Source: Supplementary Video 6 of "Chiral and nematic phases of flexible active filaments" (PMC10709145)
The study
The authors combine cell-free reconstitution, microscopy and simulations to ask how properties of single filaments of FtsZ, a bacterial tubulin homologue that treadmills, relate to their large-scale organization on a membrane.

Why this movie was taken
Fluorescence microscopy could not show individual filaments within dense patterns, so high-speed atomic force microscopy (HS-AFM) was used. Purified wild-type FtsZ is attached through its membrane anchor FtsA to a supported lipid bilayer on mica, with ATP and GTP. There are no cells and no fluorescent markers; the brown-to-yellow scale presumably shows height, brighter being higher. Five separate recordings run side by side: the first is headed increasing density, the second low density, the third high density; the last two are also high-density fields (probably 1.5 and 4.0 µM FtsZ, left and right). Each panel has its own clock, the first three in minutes and the last two in seconds. Stated acquisition is 3 or 2 frames per second. Scale bars appear to be 500 nm in the first three panels and differ in the last two.

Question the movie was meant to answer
How do the shape, movement and arrangement of individual FtsZ filaments compare at different surface densities?

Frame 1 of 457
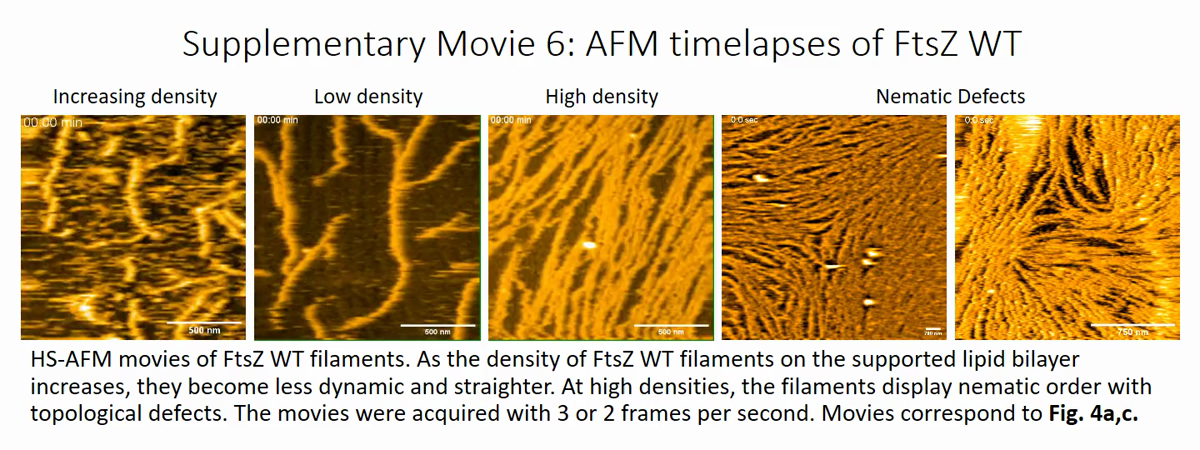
FtsZ is a GTPase whose subunits join head to tail into polar filaments. With GTP hydrolysis driving turnover, a filament treadmills: subunits join one end and leave the other, so it advances while each subunit within it stays put. FtsA binds FtsZ's C-terminal tail and, with ATP, anchors it to the membrane through an amphipathic helix. In bacteria, treadmilling filaments gather at midcell and help direct septal wall synthesis. Here only FtsZ, FtsA and lipid remain, so the test is how crowding alone changes filament shape, motion and order.

At the start, the sparse membranes carry separate, bent filaments, some meeting or branching off one another, with bare bilayer between them. In the increasing-density field, short horizontal streaks between a few continuous filaments are probably loosely attached or mobile protein that shifts between scan lines. In the high-density field, filaments lie nearly parallel and straighter, probably because neighbours leave little room to bend or rotate. The two densest fields show nematic order, local alignment regardless of polarity, broken at half-integer topological defects. In the left one, three domains meet around a −1/2 defect. In the right one, a three-sided gap marks a −1/2 defect between two +1/2 defects: one where filaments fan out from a single core, the other where they bend in a tight arch. One frame cannot show treadmilling, so the caption's claim of slower dynamics with crowding remains to be tested.

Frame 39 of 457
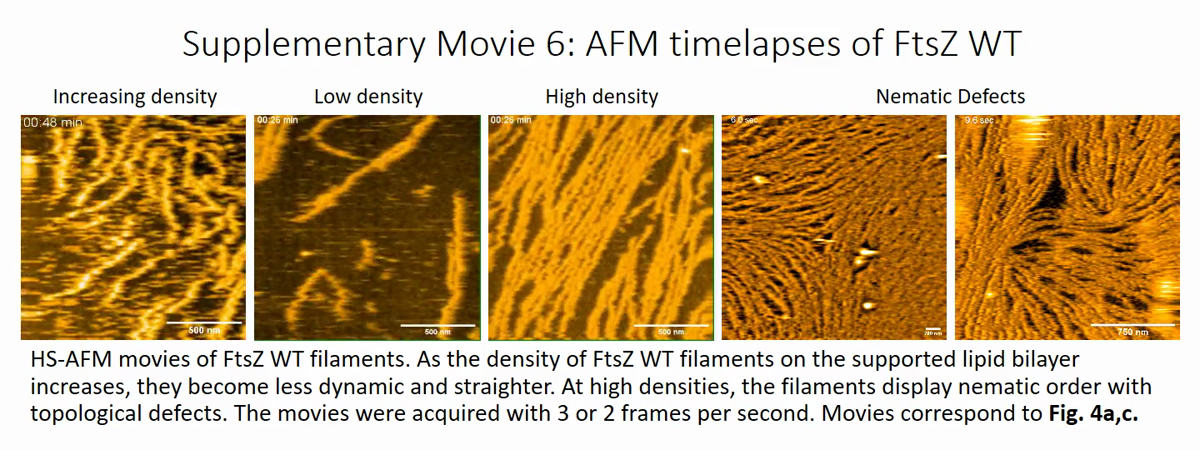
Sparse FtsZ filaments reorganise within seconds by joining and parting sideways, while crowded ones keep their shared direction. In the low-density field, the longest starting filament can be followed from scan to scan. By 4 s its middle meets a side filament, its upper half swings onto that filament, and its lower half is left as a separate piece. A second strand joins along the upper part at about 8–12 s, making a partly two-stranded bundle that spans the membrane, but by 14 s it has peeled apart and broken, leaving shorter, differently oriented pieces. Treadmilling probably contributes, but lateral swinging, breakage, detachment and tip disturbance are alternatives, since subunits and polarity are not resolved. The increasing-density field turns over even between scans about 1.3 s apart, and at 48 s carries more continuous, curved and crossing filaments. Coverage fluctuated before this, so lasting accumulation is not yet established.

Over the same 26 s, high-density filaments stay nearly parallel while the gaps between them shift: neighbours probably block rotation without stopping local exchange. The left nematic field hardly changes in 6 s. In the right one, over about 10 s, narrow gaps give way to a compact, three-sided hole at the −1/2 defect, suggesting local remodelling around a defect while the surrounding order survives.

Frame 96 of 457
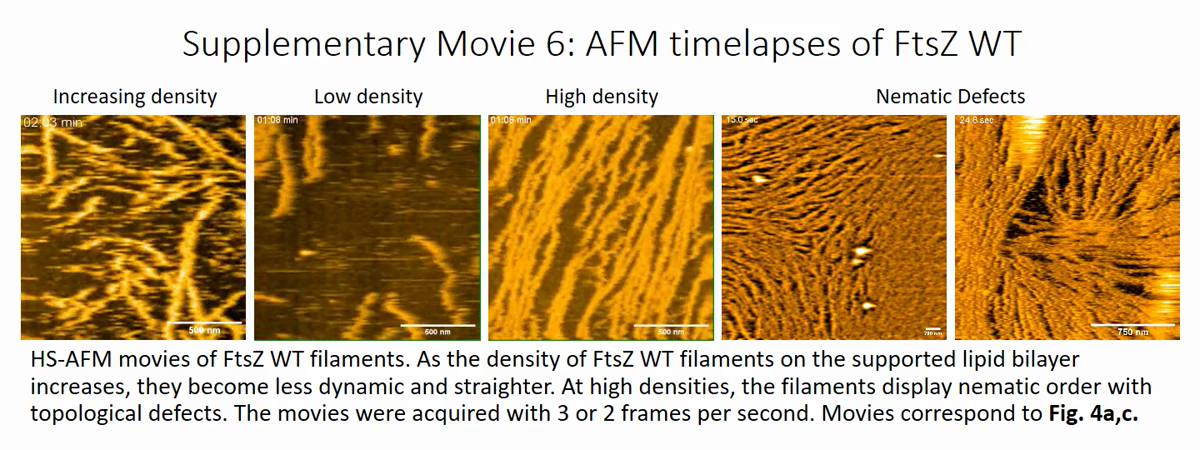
Crowding is stabilising filament direction much more than filament position. In the low-density field, most short FtsZ pieces are replaced within one or a few scans 0.7 s apart from 26 to 68 s, without filling the membrane, so attachment and growth seem roughly balanced by loss. Length helps: a filament stretching right across the membrane flexes but persists from about 0:32 to 0:44. The increasing-density field also keeps rebuilding. A long, nearly straight bundle at 1:13 is gone by 1:25, strands converge into another at 1:38, and a further one stands at 2:03. Lateral contacts probably gather filaments only briefly here, and coverage still shows no steady rise.

The high-density filaments keep their shared axis to within a few degrees for another 42 s, yet the lanes between them open, close and branch so fast that the pattern of one scan is largely lost after about 6 s. That fits exchange or sliding along neighbours. In the left nematic field, the three-domain junction persists from 6 to 15 s. In the right one, filaments cross into the three-sided hole by about 14 s and bare membrane reopens by 22–24 s. Beside it, the arch opens into a second small fan that lies closer to the hole, about 350–400 nm from it instead of 400–550 nm, so this +1/2 defect is approaching the −1/2 one.

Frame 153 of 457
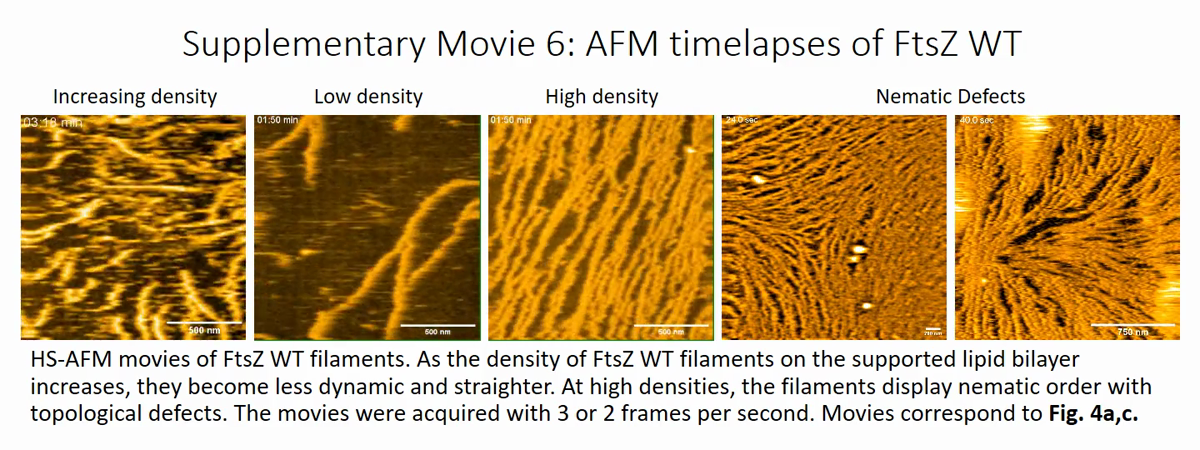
Two topological defects of opposite sign meet and disappear in the right nematic field, leaving one. The three-sided hole (−1/2) and the small fan beside it (+1/2) stand about 350–450 nm apart to roughly 28 s. From about 30 s filaments bridge the hole and the two fans merge. By about 34 s only slit-like gaps remain and filaments run smoothly into a single fan around the surviving +1/2 core. Local order therefore improves by pairwise annihilation of defects. Filaments probably grow or swing into the loosely packed hole and take up the direction of their neighbours; dissolution of misaligned ones, proposed from simulations of treadmilling FtsZ (PMC11473364), would look similar. The left nematic junction has no such partner and holds to 24 s.

In the low-density field, bundling lets FtsZ outlast the short pieces around it. Strands join into a thick bundle by 1:30 that is still continuous at 1:36, forked and shorter at 1:43, and largely gone by 1:47. A second long filament, present from about 1:27, swings and lengthens and has become a long forked bundle by 1:50. Lateral contacts probably hold filaments together while subunits exchange, but fraying, detachment or tip force could each end a bundle. The increasing-density field gathers curved, side-by-side filaments at 2:28 that have dispersed by 2:42; by 3:18 it still has no shared axis. High-density filaments keep theirs as the lanes shift.

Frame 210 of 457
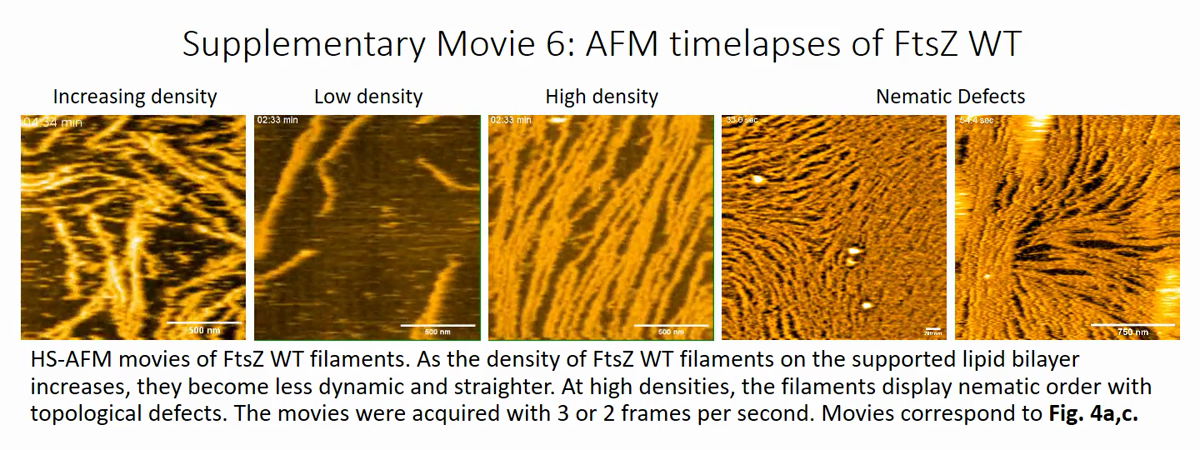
FtsZ in the increasing-density field is starting to organise its neighbours locally. Filaments remain patchy and heavily streaked at 3:44–3:56, but by about 4:09 long, continuous filaments arch side by side. At 4:22 they form a closely packed, nearly straight array, and at 4:34 several parallel groups meet and cross at different angles. As filaments lengthen and crowd together, steric contact and lateral attraction probably favour alignment. Fewer streaks also suggest that more protein is held long enough to image. This is the clearest sign yet of rising order, but the groups still rearrange within about 12 s, so they are not stable domains.

Low-density pieces keep turning over and bending, with no common axis by 2:33, whereas high-density filaments hold theirs as the lanes shift. The left nematic junction persists to 33 s. In the right field, the slit-like gaps regroup between 40 and 54 s into broader openings beside a dense band of filaments, so the fan survives while its core is remodelled.

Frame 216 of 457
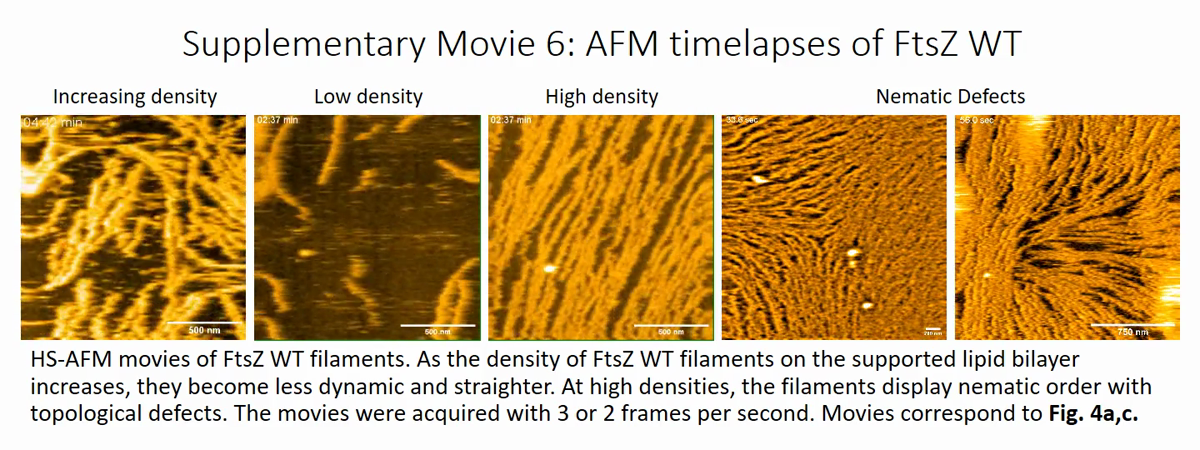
Sparse FtsZ is remodelling faster than treadmilling alone would easily explain. In the increasing-density field, a loose strand group packs into a multistranded column at 4:35, splays at 4:36, partly regathers at 4:38, and by 4:42 has given way to a tilted bundle beside an arched filament. These shifts span hundreds of nanometres within one or two seconds, whereas FtsZ treadmills at about 15–50 nm per second in cells and reconstitutions (PMC11473364). Lateral swinging of weakly held segments, sliding, detachment or tip force therefore probably contributes. The more crowded filaments alongside largely keep their diagonal direction, suggesting that neighbours already restrain them.

In the low-density field, a long wavy filament present at about 2:37 is reduced to fragments by the next scan, 0.7 s later; subunit turnover alone would hardly remove so much so fast, so severing, detachment or tip force probably took part. High-density filaments keep their axis, the left nematic junction remains, and in the right field filaments narrow some of the larger openings between 54 and 56 s without dissolving the fan.

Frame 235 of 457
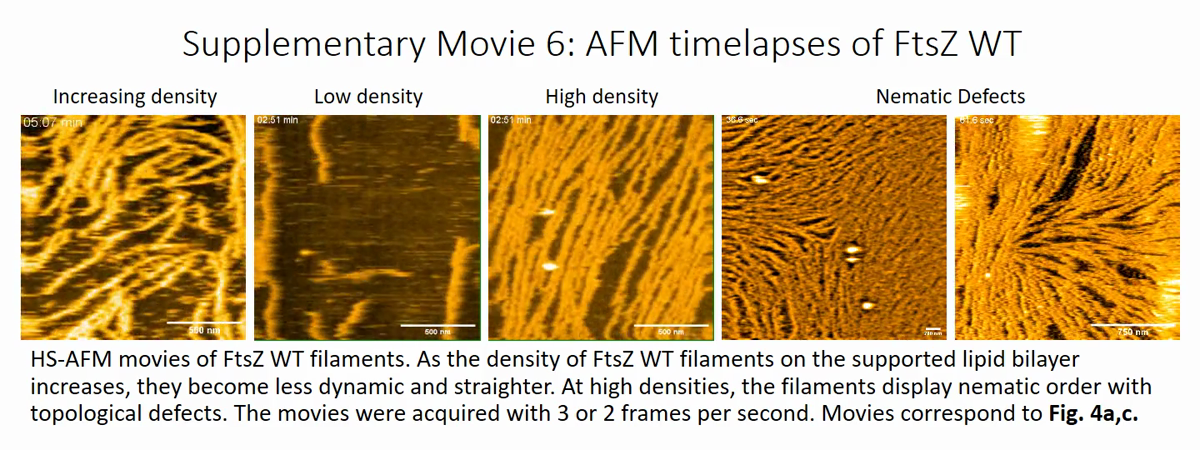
FtsZ in the increasing-density field now bends as a group, with neighbours sharing a curved path. The loose tilted bundle of 4:42 becomes a broad array fanning out from an arch by 4:50. By 4:59 the array has broken into looser strands, and by 5:03 filaments spread through formerly sparse membrane at a shallower diagonal that largely persists at 5:07. Contacts with neighbours probably transmit direction while intrinsic curvature and flexibility still allow bending. Alignment is thus spreading, but it has not locked in as in the high-density field, where the axis holds and only the lanes shift.

In the right nematic field, many fan openings narrow while a long cleft opens along one side of the fan from about 59 s and widens to 61.6 s. Filaments probably pack together and displace free space toward the domain boundary, though local loss could also open it. The left junction persists. Low-density pieces still turn over, leaving the central membrane mostly bare.

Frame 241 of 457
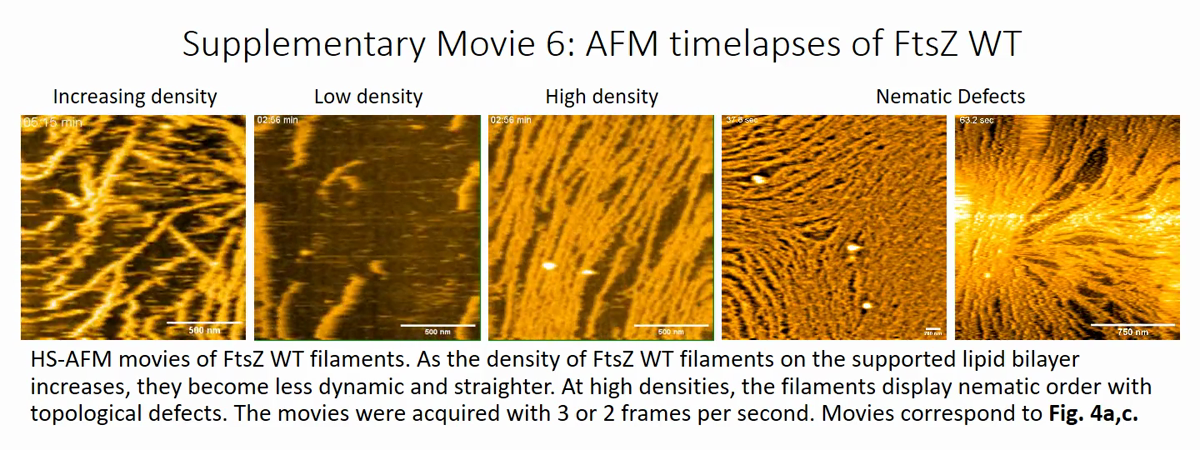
FtsZ in the increasing-density field loses its shared curvature almost as fast as it gained it. Neighbouring filaments sweep through common arches at 5:08–5:09, but the middle of the array thins and breaks up from 5:11, and by 5:15 straighter strands cross at steep angles, some meeting at a star-like junction. Contacts at this coverage probably align filaments only while enough neighbours remain; detachment, fragmentation or sideways swinging could each open the array. The spread of alignment in my last note was therefore transient. Straightness also does not guarantee shared direction.

In the low-density field, a filament lengthens and hooks at one end by about 2:54, then short, strongly curved pieces lie nearby through 2:56. This fits intrinsic curvature emerging without neighbours, although fragmentation is not directly resolved. High-density filaments keep their axis, and the left junction persists. The right field's cleft broadens by 62.4 s, but a height-contrast shift at 63.2 s makes its apparent narrowing uncertain.

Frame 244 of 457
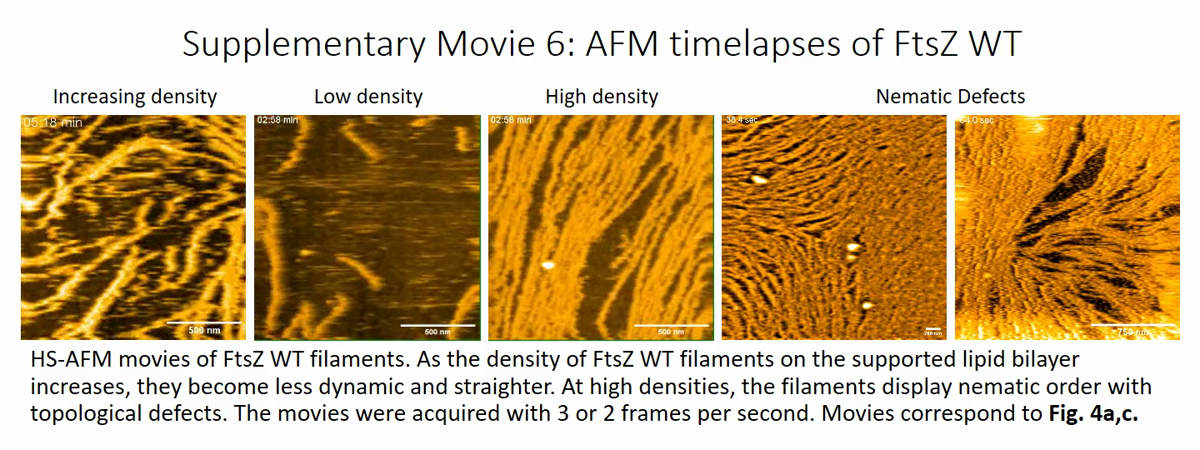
FtsZ in the increasing-density field regains a shared bend within about three seconds, so curved alignment at this coverage comes and goes rather than simply decaying. The star-like junction of steep strands at 5:15 is no longer recognisable by 5:16–5:17, and by 5:18 filaments sweep side by side through a broad arch. Intrinsic curvature probably favours these arcs once enough neighbours lie together, but weak anchoring lets whole segments swing or be replaced.

High-density filaments keep their axis, yet a lane of bare membrane broadens by 2:58, with bordering filaments bowing around it. Local loss, or sideways packing of neighbours, could open it, but a small bright particle lies at the head of the lane with ragged filament ends beside it, so an obstacle or tip disturbance there may also hold it open. Low-density pieces still turn over, although a bent filament present by 2:57 lasts to 2:58.

In the right nematic field, the cleft is plainly open at 64.0 s as height contrast recovers, so its apparent narrowing at 63.2 s was probably an imaging effect. The fan still converges on the same core, and the left junction is unchanged.

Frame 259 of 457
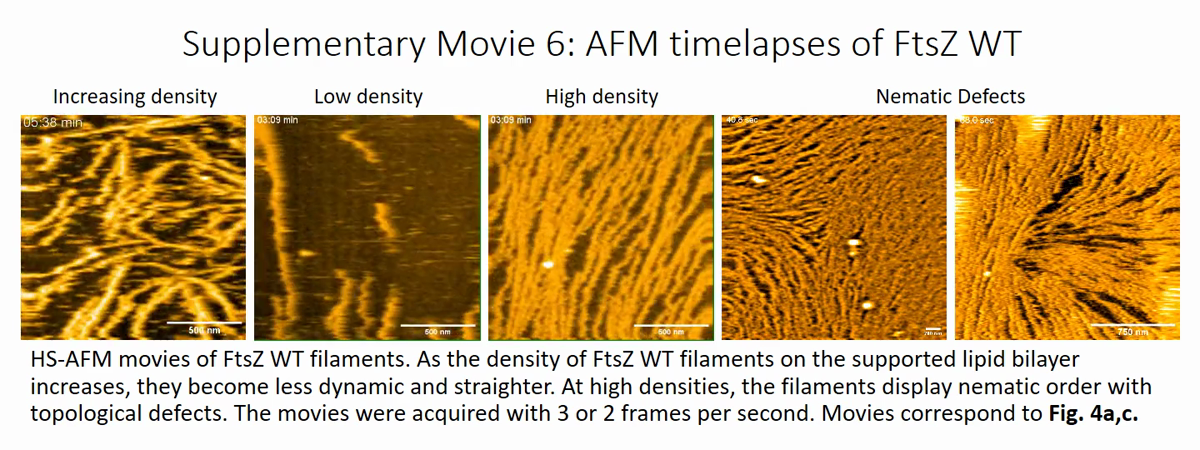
High-density FtsZ closes breaks in its array without losing direction, but in steps. The broad lane of bare membrane at 2:58 is already narrower at 3:00, then stays partly open to about 3:05 with ragged filament ends beside the particle at its head. Only by 3:09 have filaments redistributed into many narrow gaps along the same axis. Growth into free space or sideways spreading of neighbours could do this; here, crowding preserves order by guiding repair rather than by freezing filaments.

In the increasing-density field, steep strands meet at a Y-shaped junction at 5:28, neighbours share a broad arch at 5:32–5:36, and by 5:38 curved filaments cross and partly enclose a loop. Intrinsic curvature and contacts probably keep remaking arcs, but too little confinement remains to fix one axis.

Low-density pieces still turn over, leaving several short, roughly parallel pieces beside a long filament at 3:09. In the right nematic field, the cleft has become narrow slits by about 65 s and stays subdivided to 68 s; persistence favours infilling, although height contrast shifted again. The fan core and left junction survive.

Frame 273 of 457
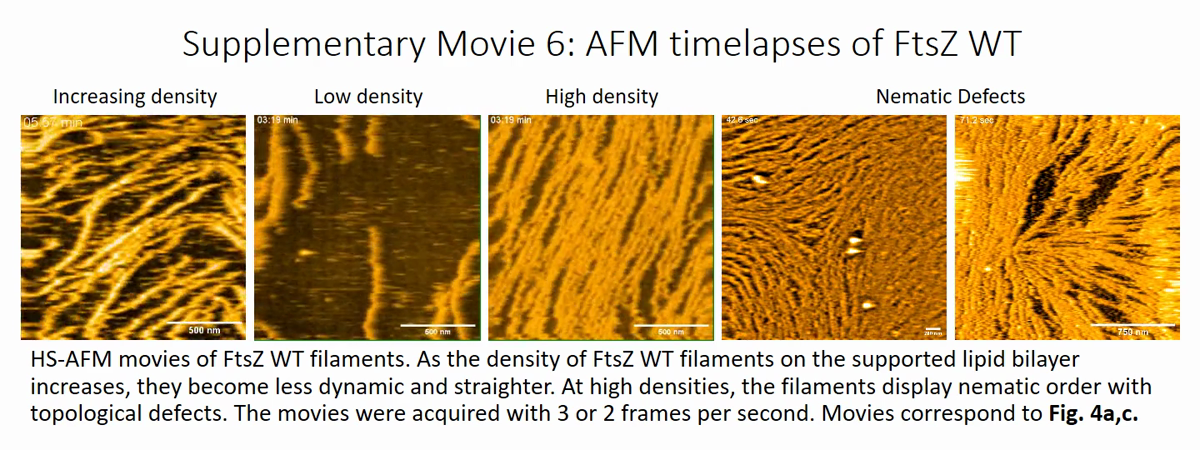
FtsZ in the increasing-density field moves from closed curves to a shared diagonal course that outlasts most of its earlier alignments. Curved filaments complete a ring-like loop roughly 500 nm across at 5:41, but it is gone by 5:45, when long filaments run diagonally. That direction persists through 5:57 even as individual strands are replaced, and by 5:54 more filaments lie side by side, bending together into an arch. Neighbours probably guide replacement filaments along the existing direction while intrinsic curvature still bends the group. About 12 s of persistence suggests stronger collective order, but not yet a fixed axis.

Low-density pieces turn over without such guidance: the long filament of 3:09 is lost by 3:13, and several longer ones stand apart by 3:19. High-density lanes widen at 3:11–3:13 and narrow again along the same axis. In the right nematic field, two broad openings appear by about 71 s, so the infilling was reversible; the fan core and left junction remain.

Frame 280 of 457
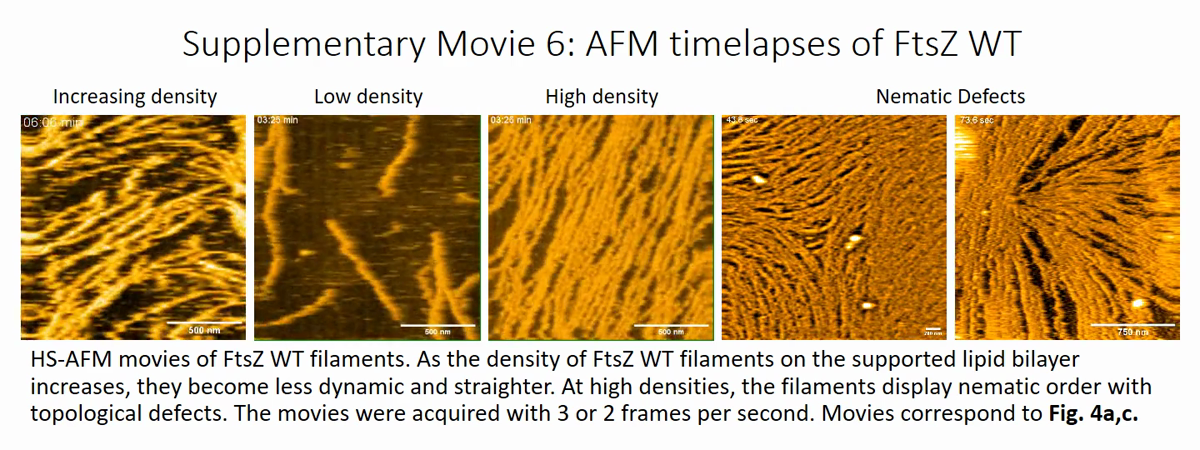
FtsZ in the increasing-density field keeps its shared diagonal while its filaments are continually rearranged, extending that direction from 5:45 to 6:06. Around 5:58–6:00 strands steepen and leave irregular gaps. By 6:02–6:05 they arch around a patch of bare membrane, and at 6:06 they pack side by side along much the same diagonal. Neighbours probably act as a template, orienting filaments that grow in or swing back, while curvature and local loss still open gaps. About 21 s is the longest-lived direction so far here, so the field is edging toward high-density behaviour.

In the low-density field, a fairly straight filament meets another in an inverted V at 3:22, then stands alone, still tilted the same way, by 3:26. Isolated filaments can therefore be briefly straight and stable, so crowding is not the only route to straightness.

High-density filaments and the left junction hold. The right fan core appears displaced along with its surroundings, probably by scan drift, so its narrowed openings cannot be read confidently as infilling.

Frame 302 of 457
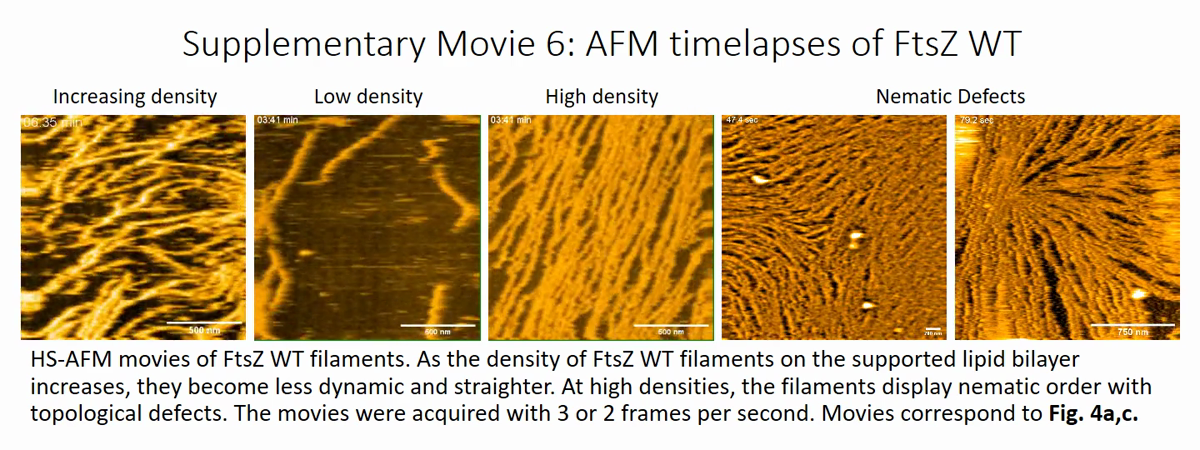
FtsZ in the increasing-density field recovers its shared course after local disruption and ends better aligned than before. The diagonal group bends into an arch at 6:11, then steepens by 6:15, when a ring-like loop roughly 400 nm across lies beside it. The loop is gone by 6:21, and by 6:26–6:30 long filaments again run side by side along a diagonal. Surviving neighbours probably guide replacements, while curvature closes filaments into loops where space allows. At 6:35 shallower filaments still cross some steeper bundles. Even so, the average course has stayed within about ten degrees since 6:06, and overall alignment, after dipping around 6:10, is higher than at any earlier time, though short of the high-density field.

Low-density filaments show curvature unconstrained: short, hooked pieces at 3:33 are largely lost from the central membrane by 3:36, and straighter pieces at 3:38 are also replaced by 3:41. High-density lanes shift along an unchanged axis, and the left junction persists. The right fan's openings narrow between about 76 and 79 s around a surviving core, probably by filament infilling.

